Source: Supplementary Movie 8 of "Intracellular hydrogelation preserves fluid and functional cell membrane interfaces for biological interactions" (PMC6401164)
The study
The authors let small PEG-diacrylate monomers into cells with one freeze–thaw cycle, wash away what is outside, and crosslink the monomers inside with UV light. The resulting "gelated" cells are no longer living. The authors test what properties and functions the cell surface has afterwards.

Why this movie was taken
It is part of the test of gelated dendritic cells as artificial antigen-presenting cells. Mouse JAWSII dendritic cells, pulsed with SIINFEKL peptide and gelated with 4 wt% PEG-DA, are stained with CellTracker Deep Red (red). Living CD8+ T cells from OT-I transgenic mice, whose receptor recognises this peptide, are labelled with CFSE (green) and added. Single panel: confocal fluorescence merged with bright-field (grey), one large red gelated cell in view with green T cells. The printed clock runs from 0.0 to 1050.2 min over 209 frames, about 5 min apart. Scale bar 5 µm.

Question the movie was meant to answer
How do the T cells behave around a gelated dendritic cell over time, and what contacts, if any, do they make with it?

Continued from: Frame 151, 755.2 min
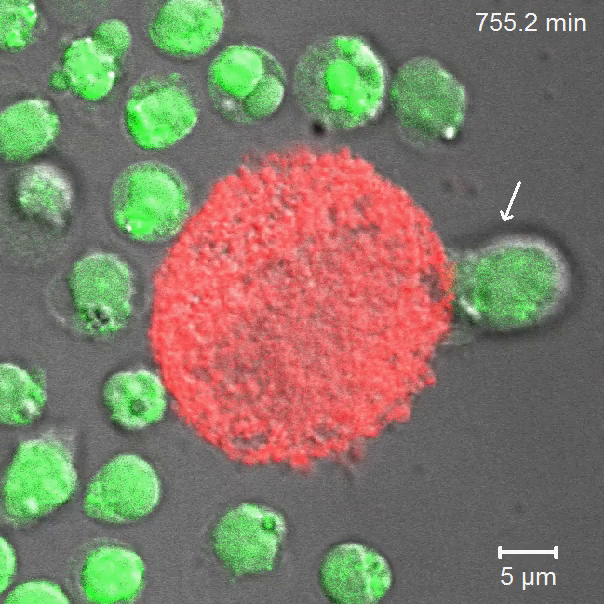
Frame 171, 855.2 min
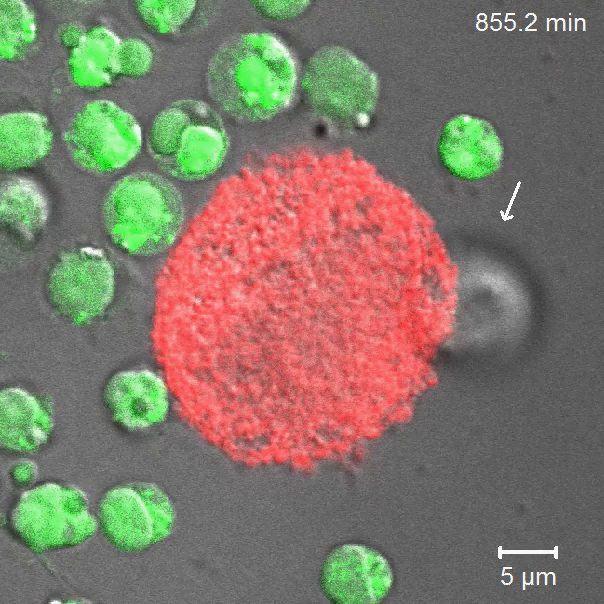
The T cell on the gelated dendritic cell stays at its site for another 100 minutes and becomes much less restless, so this contact now looks closer to a sustained, arrested one. By 770 min its body has contracted and swung down the flank, and by 790 min it has left the optical section, taking its CFSE signal with it. A rounded bright-field blur then stays at the same flank through 855 min. Continued adhesion with a quieter actomyosin cortex would explain this, though contact cannot be resolved out of focus, and weakening or death could also still the cell.

The large free T cell below the old flank cell, meanwhile, breaks down. It grows knobs by 775–780 min, throws out lobes spanning 12–16 µm by 785–805 min, and is pinched into two lobes with small shed vesicles at 805–835 min, before drawing together with thin fibres trailing by 855 min. Such blebbing, thin processes and shed fragments fit apoptotic disassembly, known from T cells (PMC6288192); a failed division is less likely but possible. If this is the T cell that was anchored earlier, its long contact did not keep it alive.

The granular and haloed neighbours at that flank turn with their contents fixed together and do not spread, which favours passive rolling.

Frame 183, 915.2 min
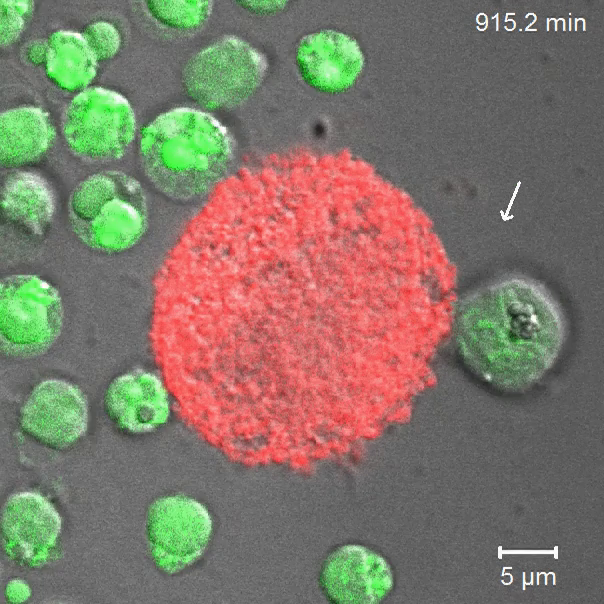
The T cell's long hold on the gelated dendritic cell is loosening into a narrow contact or near-release, after about three hours at this flank. It stays mostly out of plane until 895 min, then regains focus and CFSE signal by 905–915 min as a sphere about 9.5 µm wide, shifted outward by roughly 3 µm and just touching the surface, with no spread base or tail. This confirms a whole, persisting cell inside the blur, but a sustained, arrested contact now looks less secure. Its size and clustered granules fit activation growth, whereas its dim CFSE and loss of shape change also fit swelling or decline.

The blebbing free T cell completes what is probably its death. It rounds by 885–890 min, and at 895–900 min it is a pale, swollen sphere about 9 µm across with CFSE confined to condensed lobes. It now resembles the haloed cells around the gelated cell, so many of those are probably dying or dead rather than engaged.

One such cell with two CFSE-filled lobes tumbles as a unit, brushes the surface at 895–905 min and leaves. Another comes to rest near the upper flank without flattening, and a round T cell passes the upper pole without binding. These look like drift and weak contact; only the old flank cell stays put.

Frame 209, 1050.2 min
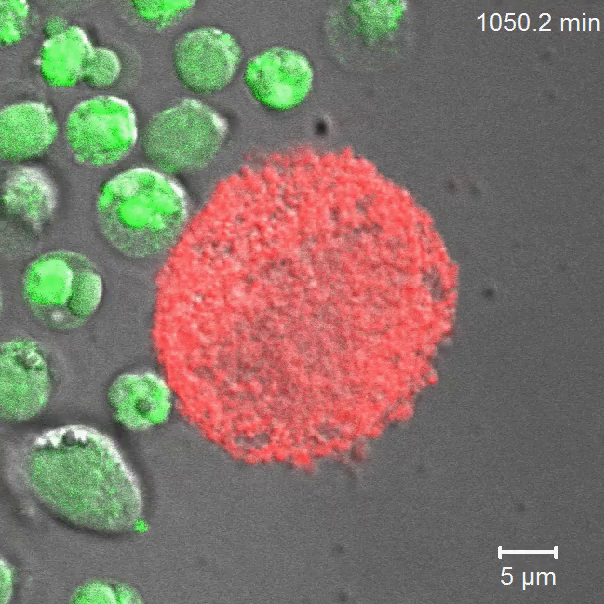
The large, dim T cell was letting go to move, not declining. It is off its site by 925 min, and probably the same cell reaches the gelated dendritic cell about 14 µm along the edge by 930 min with a CFSE-bright tip toward it, and is attached by 940 min. It overlaps the lower flank out of focus around 955 min, spreads into a cornered shape at 970 min, presses its vesicles toward the contact at 985 min and stays as a blur until 995 min. By 1000 min it has gone, after about an hour.

A large tapered cell, probably this one, re-enters below by 1010 min, nears the underside at 1020–1025 min, swings away, then overlaps the lower flank at 1040 min, where the old flank T cell tilts out of focus for one frame. By 1050 min it lies beside that cell, about 12 µm long with a CFSE-bright trailing tip, likely a uropod. These reversals and shape changes favour actomyosin-driven crawling over drift. A myeloid contaminant is still possible.

The haloed T cell near the upper flank stays beside the surface without spreading, so persistence alone does not mean a synapse. The gelated outline survives the whole recording. Its surface supports repeated, reversible engagement, but without a peptide-free control, antigen specificity and activation remain unproven.

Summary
The gelated dendritic cell is a non-living partner: its preserved surface can present peptide–MHC and adhesion proteins, while living T cells supply all the active movement. Its knobbly outline, about 27 µm wide, survives all 1050 min, even as attached cells pull on it.

A T cell held the upper pole from 45 to 230 min on a base that spread to 9 µm and then repeatedly narrowed and widened. A second held the lower flank from 240 to 370 min, its contact shrinking from 4–5 to about 1 µm after 325 min. A third, probably the first cell returning, kept a foot on one patch from 280 to 465 min while its body stretched, folded and swung. From 690 min a large, dim, motile cell explored the bare flank, settled there from about 720 to 915 min, and re-engaged elsewhere from 930 to 995 min and briefly at 1040 min. Adhesion working against actomyosin contraction probably explains these cycles. Most other T cells drifted past or touched without spreading, and some visibly died.

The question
The movie answers this partly. It shows clearly that a few T cells make active, repeated, reversible contacts, the main ones lasting about two to three hours, by spreading, tethering and pivoting (45–230, 240–465 and 720–995 min; 375 min is the clearest tethered frame). Most neighbours never spread. The old flank cell keeps a narrow contact throughout and is displaced only when a motile cell comes alongside (520, 585 and 1040 min), so proximity or persistence alone is not a synapse. Several contacts lay partly out of focus, and identities across gaps are inferred. The authors report no active engagement with glutaraldehyde-fixed dendritic cells, which argues against simple stickiness, but that control is not in this movie. Without a peptide-free or mismatched-peptide control, or a calcium or synapse marker, the movie cannot show antigen recognition or activation.

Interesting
1. Anchored T cells keep moving instead of arresting (280–465 min). This resembles the motile contacts (kinapses) that naive CD8 T cells keep for over three hours on artificial stimulatory spots (PMC5775504), so it need not be a defect of the gelated partner. The missing dendritic-cell cytoskeleton could still matter, since dendritic cells lacking the actin regulator WASp form smaller synapses (PMC5404712), whereas lost membrane fluidity is less likely, since macrophages gelated by a different chemistry keep it (PMC10771422). Compare living and gelated dendritic cells, with and without SIINFEKL, using calcium and LFA-1 reporters.

2. T cells die during the recording. The flank cell balloons at 40 min, and a large free T cell, probably the one anchored until 465 min, blebs from 775 min and swells into a pale sphere with condensed CFSE by 895 min. Many other cells share that final look, so they have probably died too. Whether culture, light or stimulation is to blame is unknown. Add annexin V and a membrane-impermeant dye, with unilluminated and T-cell-only controls.

3. The large cell that explores the bare flank has dim CFSE, and what is probably the same cell later shows a bright trailing tip (1050 min). It could be an enlarged, activated T cell, one that diluted CFSE by dividing, or a myeloid contaminant; identity is uncertain. Stain live for CD8, CD69 and CD11b, and track it continuously in three dimensions.

